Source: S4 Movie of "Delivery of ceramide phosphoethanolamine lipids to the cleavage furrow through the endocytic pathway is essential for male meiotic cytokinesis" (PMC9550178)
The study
The authors work on ceramide phosphoethanolamine (CPE), a membrane sphingolipid made by the enzyme CPES, and test what it does in Drosophila male germ cells. They release cysts (groups of interconnected spermatocytes wrapped by two somatic cyst cells) from dissected testes of young males into culture medium and film them live on a spinning disk confocal microscope.

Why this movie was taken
It is one of a set of three with the same markers: control, cpes mutant, and, here, cpes mutant with a wild-type CPES transgene put back (UAS-CPES driven by Tub-Gal4). An intact cyst in meiosis I is filmed. Green: Sqh-GFP-RLC, the myosin II regulatory light chain, a marker for the actomyosin contractile ring. Red/orange: Feo-mCherry (fascetto, a microtubule cross-linking protein), a marker for the central spindle. Single panel, shown as a volume in a bounding box; z stacks of about 80 slices, 0.5 µm apart, every 2 min; printed clock 0 to about 82 min. Scale bar 10 µm.

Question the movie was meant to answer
How do the contractile ring and the central spindle behave during meiosis I division when CPES is supplied to the mutant?

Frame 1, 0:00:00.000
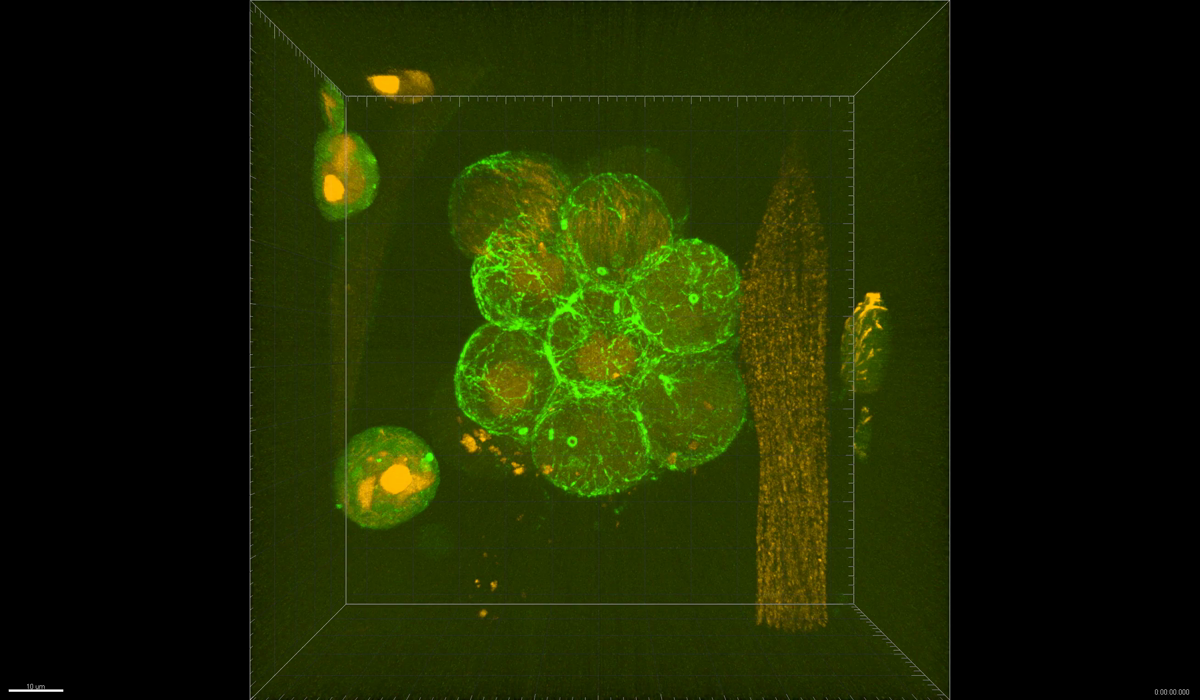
This is a cyst of primary spermatocytes about to divide by meiosis I. Drosophila germ cells reach this stage as 16 sisters inside two somatic cyst cells, still joined because earlier mitotic cytokineses were incomplete. Normally at anaphase, Feo, the fly PRC1 homologue, cross-links antiparallel microtubules into the central spindle. Signals from there and from astral microtubules activate Rho1 at the equatorial cortex, where myosin II builds a contractile ring that closes down to a new ring canal. Ring and central spindle depend on each other, and the ring must stay attached to the plasma membrane as it pulls that membrane inward. CPE is a lipid of that membrane, so restoring CPES in the mutant tests whether its loss accounts for any division defect.

No cell has a furrow or an equatorial ring yet. Myosin II forms a filamentous cortical mesh, densest at cell contacts, and the small bright rings and bars are probably old ring canals seen face-on or edge-on. The sisters are already at different stages. In three cells (the left one, one deep in the cyst and one between the two uppermost cells) Feo fills a rounded cloud, probably a nucleus still intact. In most others it is spread evenly, suggesting that the nuclear envelope has broken down, and in the two uppermost cells it lies along long fibres, suggesting they are furthest ahead. The neighbouring long, tapered bundle is probably elongating spermatids.

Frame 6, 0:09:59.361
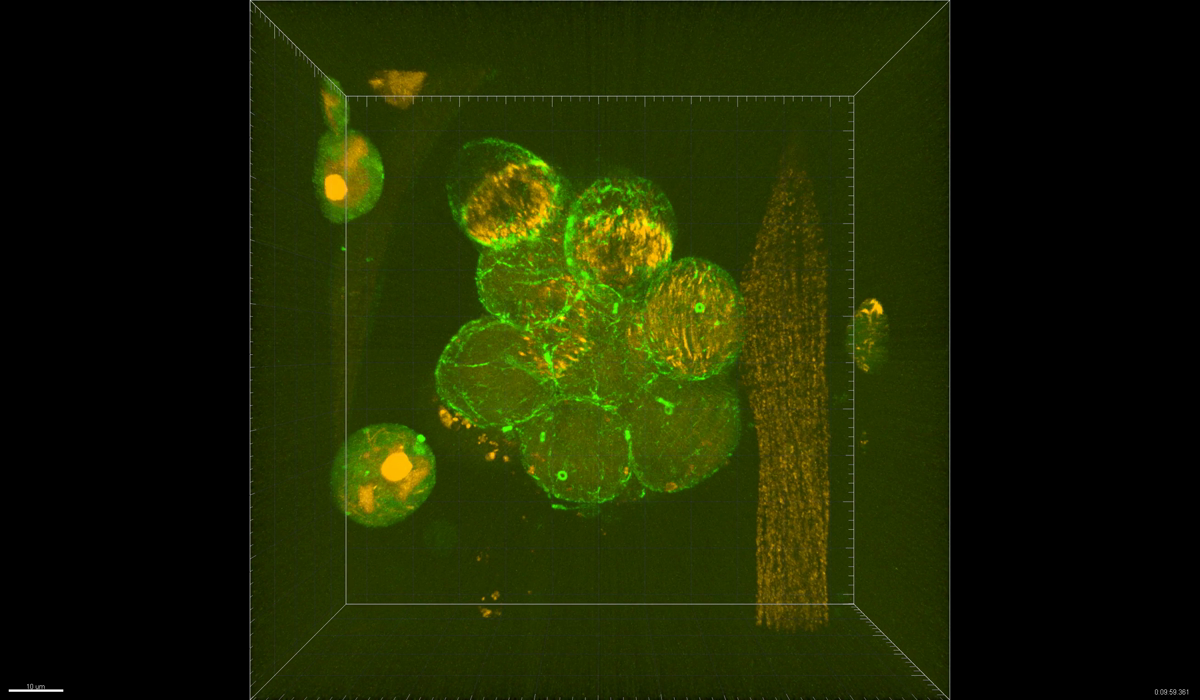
The cyst is entering anaphase cell by cell, and the two uppermost spermatocytes lead, as their early Feo fibres suggested. In them Feo has gone from faint, long fibres to thick, bright bundles gathered in a midzone band: antiparallel microtubules are being cross-linked. In other cells, falling Cdk1 activity at anaphase onset frees PRC1 family proteins to do this, probably also here. The upper left cell's bundles ring a dark centre, so many lie near the cortex, like the peripheral microtubules whose contact with the equator precedes ring formation in fly spermatocytes (PMC4029619). A central cell shows bundles by about 8 minutes, and the right-hand cell gains fibres mostly in the last 2.

Myosin II is also reorganising. Its mesh thins across the cyst, even in cells without Feo bundles, and it brightens where the upper left cell's Feo band meets the cortex, probably the start of a contractile ring. No furrow has clearly ingressed. The Feo clouds in the left cell, the deeper cell and the cell between the leaders fade into the cytoplasm within about 4 minutes, consistent with nuclear envelope breakdown. None of these three has clear bundles yet, so while the leaders are in anaphase these sisters have only just lost their nuclei.

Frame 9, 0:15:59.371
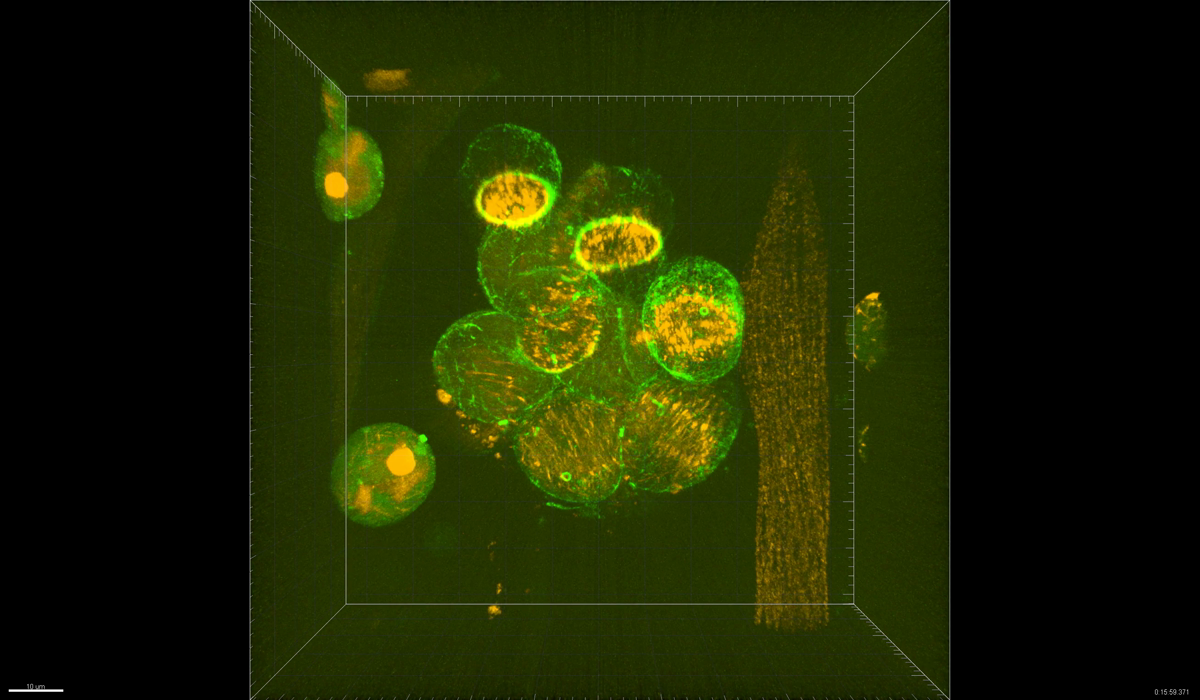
The two leading spermatocytes have built complete contractile rings and begun cytokinesis. In both, the equatorial myosin II becomes a continuous hoop around the Feo band by about 12 to 14 minutes, while the mesh over the rest of the cortex thins. This fits local Rho1 activation plus flow or loss of polar myosin, which the movie cannot separate. By 16 minutes the hoops are narrower, the upper left one by roughly a fifth, and its cell is visibly indented.

Feo stays just inside each ring and the two overlap at the rim, so ring and midzone are shrinking together. The dark centre in the upper left cell fills with bundles, probably as constriction packs peripheral and interior microtubules together.

The right-hand cell compacts its Feo into a band, but its myosin is still a broad mesh. The central cell has a partial myosin arc. Feo fibres appear in the lower right cell by 12 minutes, then in the left and bottom cells, extending the staggered anaphase order.

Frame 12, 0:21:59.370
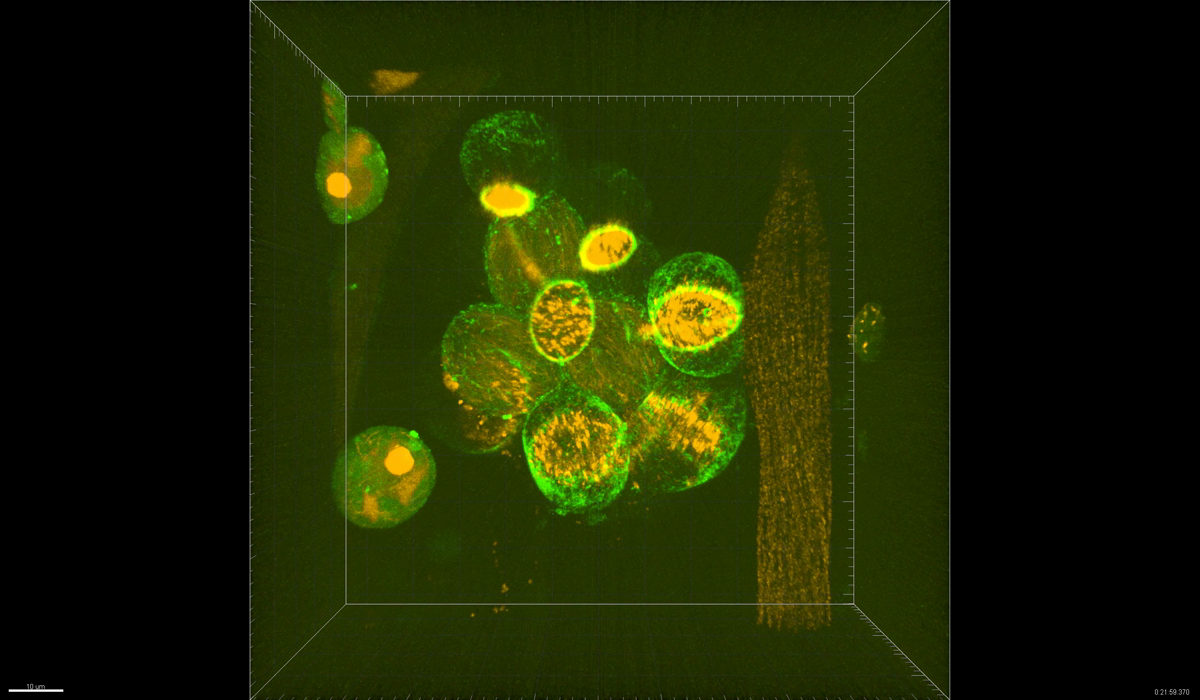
The two leading spermatocytes are constricting steadily. Each ring narrows by about a third in 6 minutes, from roughly 15 to 10 µm, with no pause or regression. Feo fills each shrinking ring almost solidly, so the midzone is being compacted as the ring closes. Ring and midzone stay in register, consistent with restored CPES supporting coupled ingression, though neither cell has finished.

The central cell's partial myosin arc closes into a complete hoop by about 20 minutes and then narrows. The right-hand cell follows, gathering its broad mesh into an equatorial ring around its Feo band by 22 minutes.

The bottom cell's cortical myosin becomes denser as its Feo bundles gather around a dark centre, so here the mesh strengthens before focusing rather than simply thinning. Fly spermatocytes filmed elsewhere also load myosin along the cortex before concentrating it at the equator; there only the second step needed microtubules and Rho1 (PMC4029619), so this early mesh need not mean broad Rho1 activity. Feo also tightens into a band in the lower right cell, and a hidden cell behind the one between the leaders shows a thin, edge-on Feo band. Faint long fibres appear in a cell deeper in the cyst. Small myosin rings persist unconstricted, supporting their reading as old ring canals.

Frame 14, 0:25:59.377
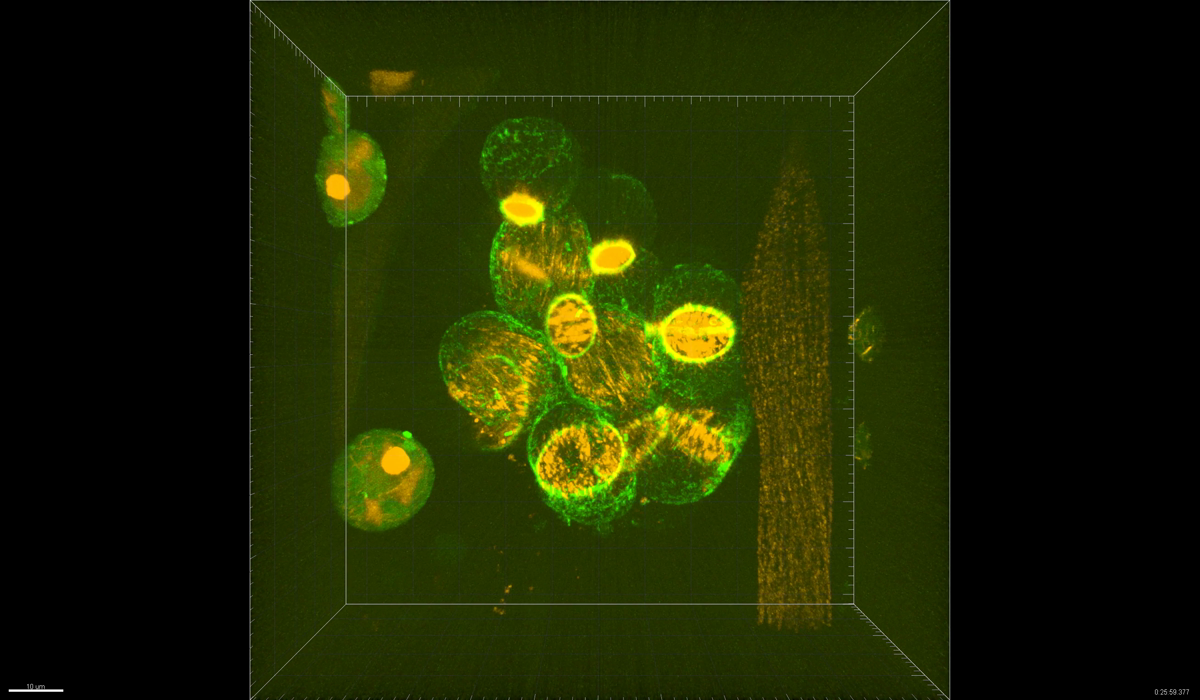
The first four rings keep closing while the next cells enter the same programme. Both leaders narrow from about 10 to 8 µm, the central ring from about 15 to 12 µm, and the right-hand ring from about 17 to 14 µm. Each loses about a fifth of its width in 4 minutes, so the leaders' absolute speed has probably eased as they get small. None stalls or reopens, and the myosin hoop still hugs a packed Feo core.

The bottom cell now focuses its dense cortical mesh into a ring hugging its Feo bundles, first along part of the rim and then nearly all round, as the mesh beyond it thins. The right-hand cell's polar mesh also fades. Both fit broad recruitment followed by equatorial concentration, though local assembly and cortical flow remain indistinguishable.

Feo fibres thicken in the left cell, the deeper cell and the cell between the leaders, probably early anaphase bundling. The lower right cell's band has not yet acquired a clear complete ring.

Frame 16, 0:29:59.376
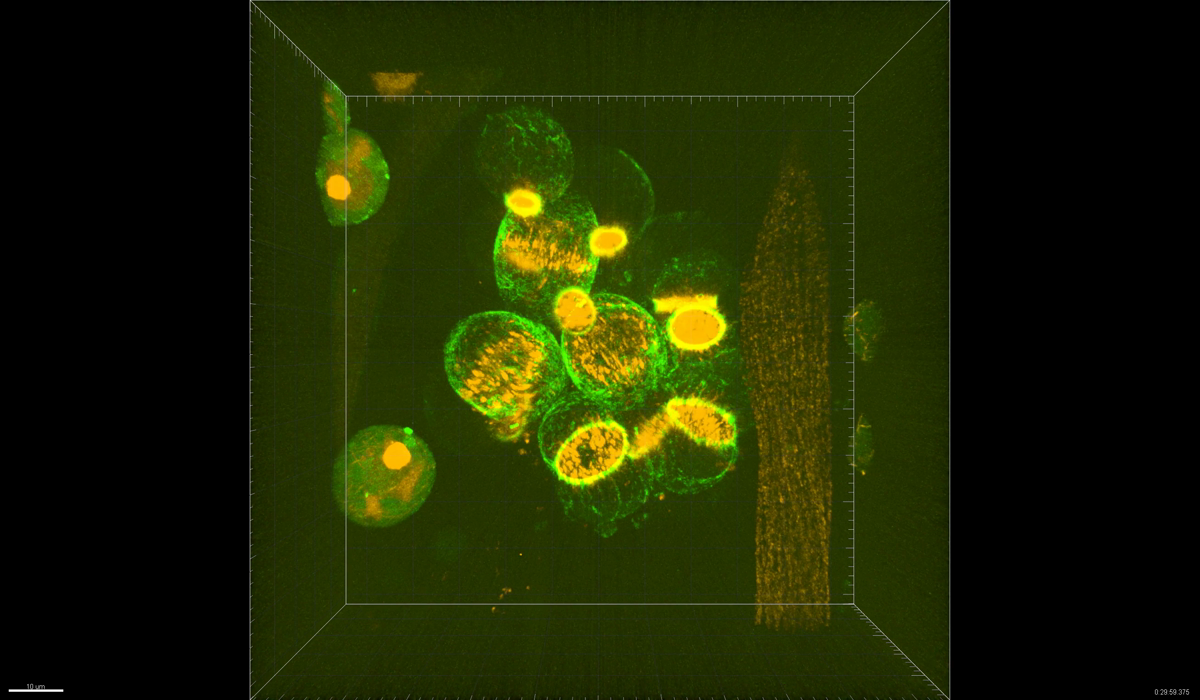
Cytokinesis is spreading through the cyst while the leading cells enter a slower closing phase. The leaders' rings narrow only from about 8 to 6.5 µm, whereas the central ring goes from about 11.5 to 9 µm and the right-hand ring from about 13 to 10.5 µm. This supports the earlier suggestion of late slowing, perhaps because the packed midzone resists compression or because the rings are nearing ring-canal size. In the central and right-hand cells, gaps between Feo bundles close as each ring tightens.

The bottom cell's ring is complete and constricting, and the lower right cell now has the ring it lacked, a myosin rim around its Feo band. Behind the right-hand ring, another cell's midzone emerges edge-on, also rich in myosin.

In the left and deeper cells, Feo fibres thicken into bundles while cortical myosin grows denser, repeating the bottom cell's recruitment-before-focusing sequence. The cell between the leaders gathers Feo into an equatorial band, but has no complete ring yet.

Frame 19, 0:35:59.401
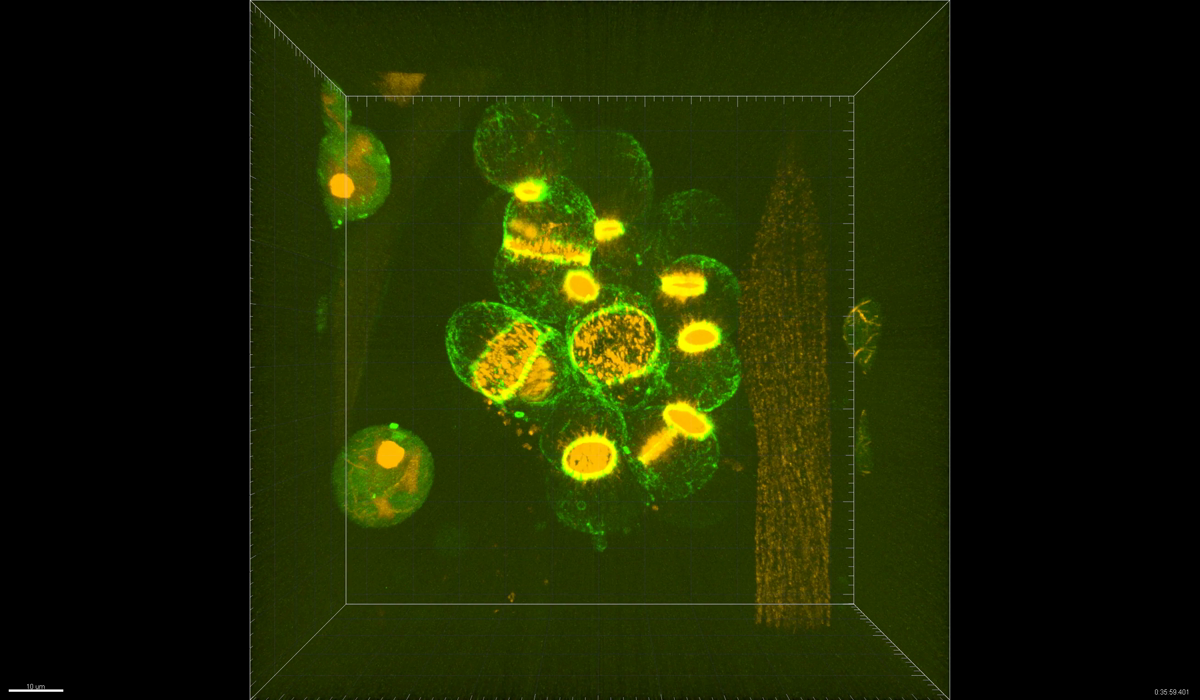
The last visible group of spermatocytes now builds its rings, while the leaders come close to a minimum size. The left cell, the deeper cell and the cell between the leaders all concentrate their mesh into equatorial myosin around 34 to 36 minutes. The deeper cell's hoop, about 16 µm wide, encloses many separate Feo bundles, while the cell between the leaders is just becoming indented at its band. Recruitment before focusing therefore recurs in the left and deeper cells, with little ingression yet.

The leaders narrow only from about 6.5 to 6 µm, while the central ring reaches roughly 6 µm and the right-hand ring roughly 8 µm. This strengthens the case for late slowing, probably as the midzone becomes hard to compress or ring-canal size nears. The bottom ring shrinks from about 13 to 10 µm and its dark Feo-free centre nearly fills, repeating the earlier midzone packing. No ring visibly detaches or reopens, as expected if restored CPES keeps membrane and ring coupled.

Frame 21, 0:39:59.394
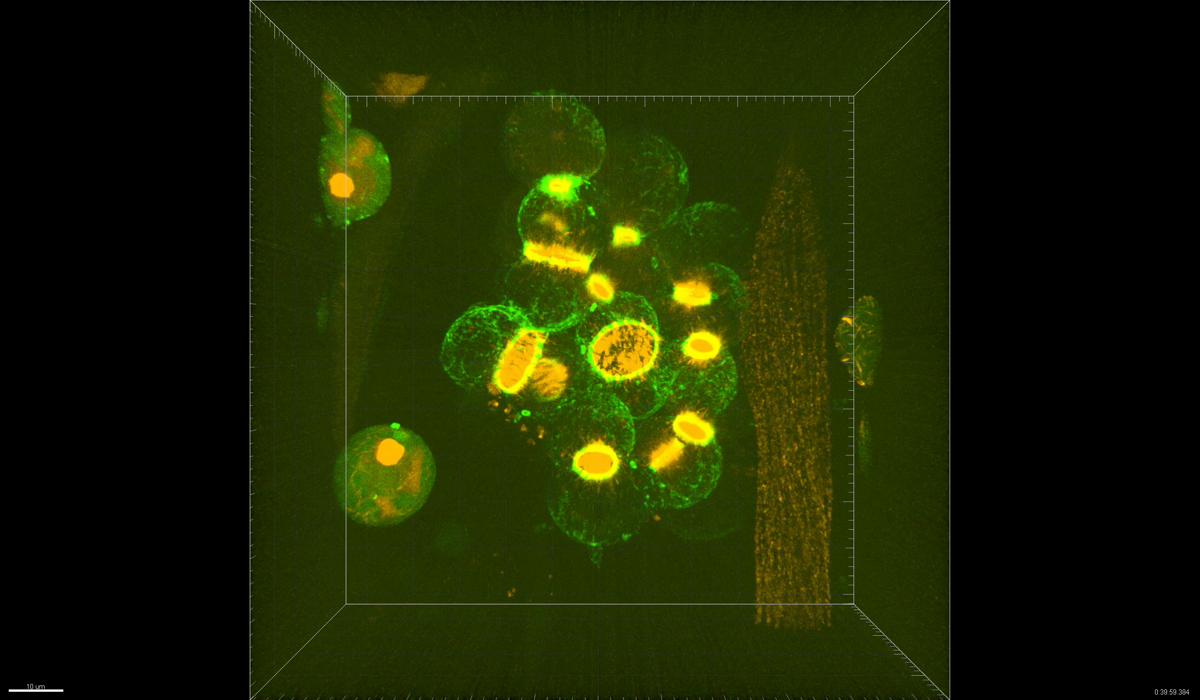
The late group now constricts quickly while the leaders sit near their minimum size, so ring speed appears to depend on how far a cell has closed. In 4 minutes the deeper cell's ring narrows from about 16 to 12.5 µm, and the left cell and the cell between the leaders shrink to a similar degree. As they do, their separate Feo bundles pack together: the left midzone becomes almost solid, while the deeper one still has gaps. The left cell keeps a strong cortical mesh beyond its ring, so the polar mesh need not clear before ingression.

The central ring narrows only from about 6 to 5 µm, the right-hand ring from about 8 to 7 µm and the bottom ring from about 10 to 8.5 µm, again showing late slowing. In the upper left leader, myosin now spreads as a halo around a smaller Feo core, perhaps as the ring begins to remodel or disassemble near ring-canal size. No daughters visibly re-fuse.

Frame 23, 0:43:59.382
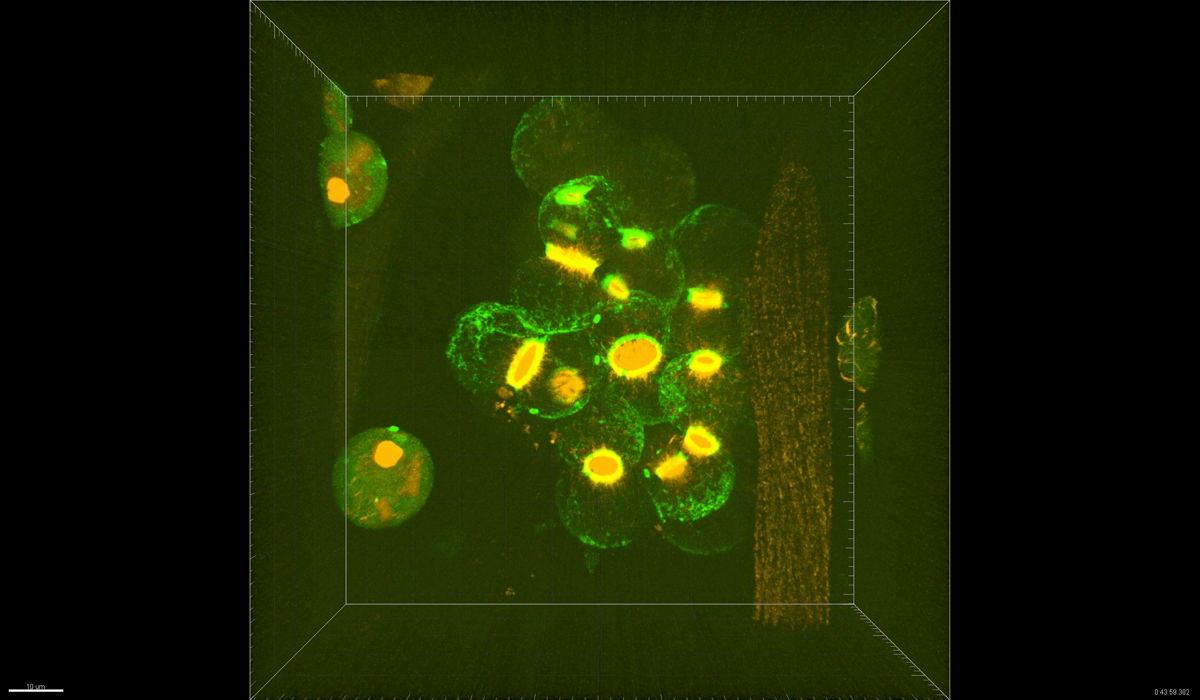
The leaders are now dismantling their midzones while the late group is still constricting. In both leaders Feo shrinks to a small, dimmer core, while myosin II remains as a broad patch around it. The smaller central ring begins to look similar, with myosin extending past its Feo at one end. Midzone Feo therefore appears to decline before ring myosin, probably as microtubules are lost and the ring matures into a new ring canal; the halo suggests ring remodelling more than wholesale disassembly.

The deeper ring narrows from about 12 to 10 µm and its Feo gaps nearly close, while the left cell and the cell between the leaders shrink similarly. The bottom ring eases from about 8.5 to 7 µm. Feo fibres fan out from several rings, probably midzone bundles flaring toward the daughters.

The left cell's outer daughter keeps a thick myosin mesh, and myosin brightens along its contact with the rounded daughter of the cell between the leaders. The wavy line this makes probably follows the outlines of two adjoining round cells, not a new furrow. Mesh also strengthens in some daughters on the right, perhaps as cortical myosin recovers. No furrow visibly reopens.

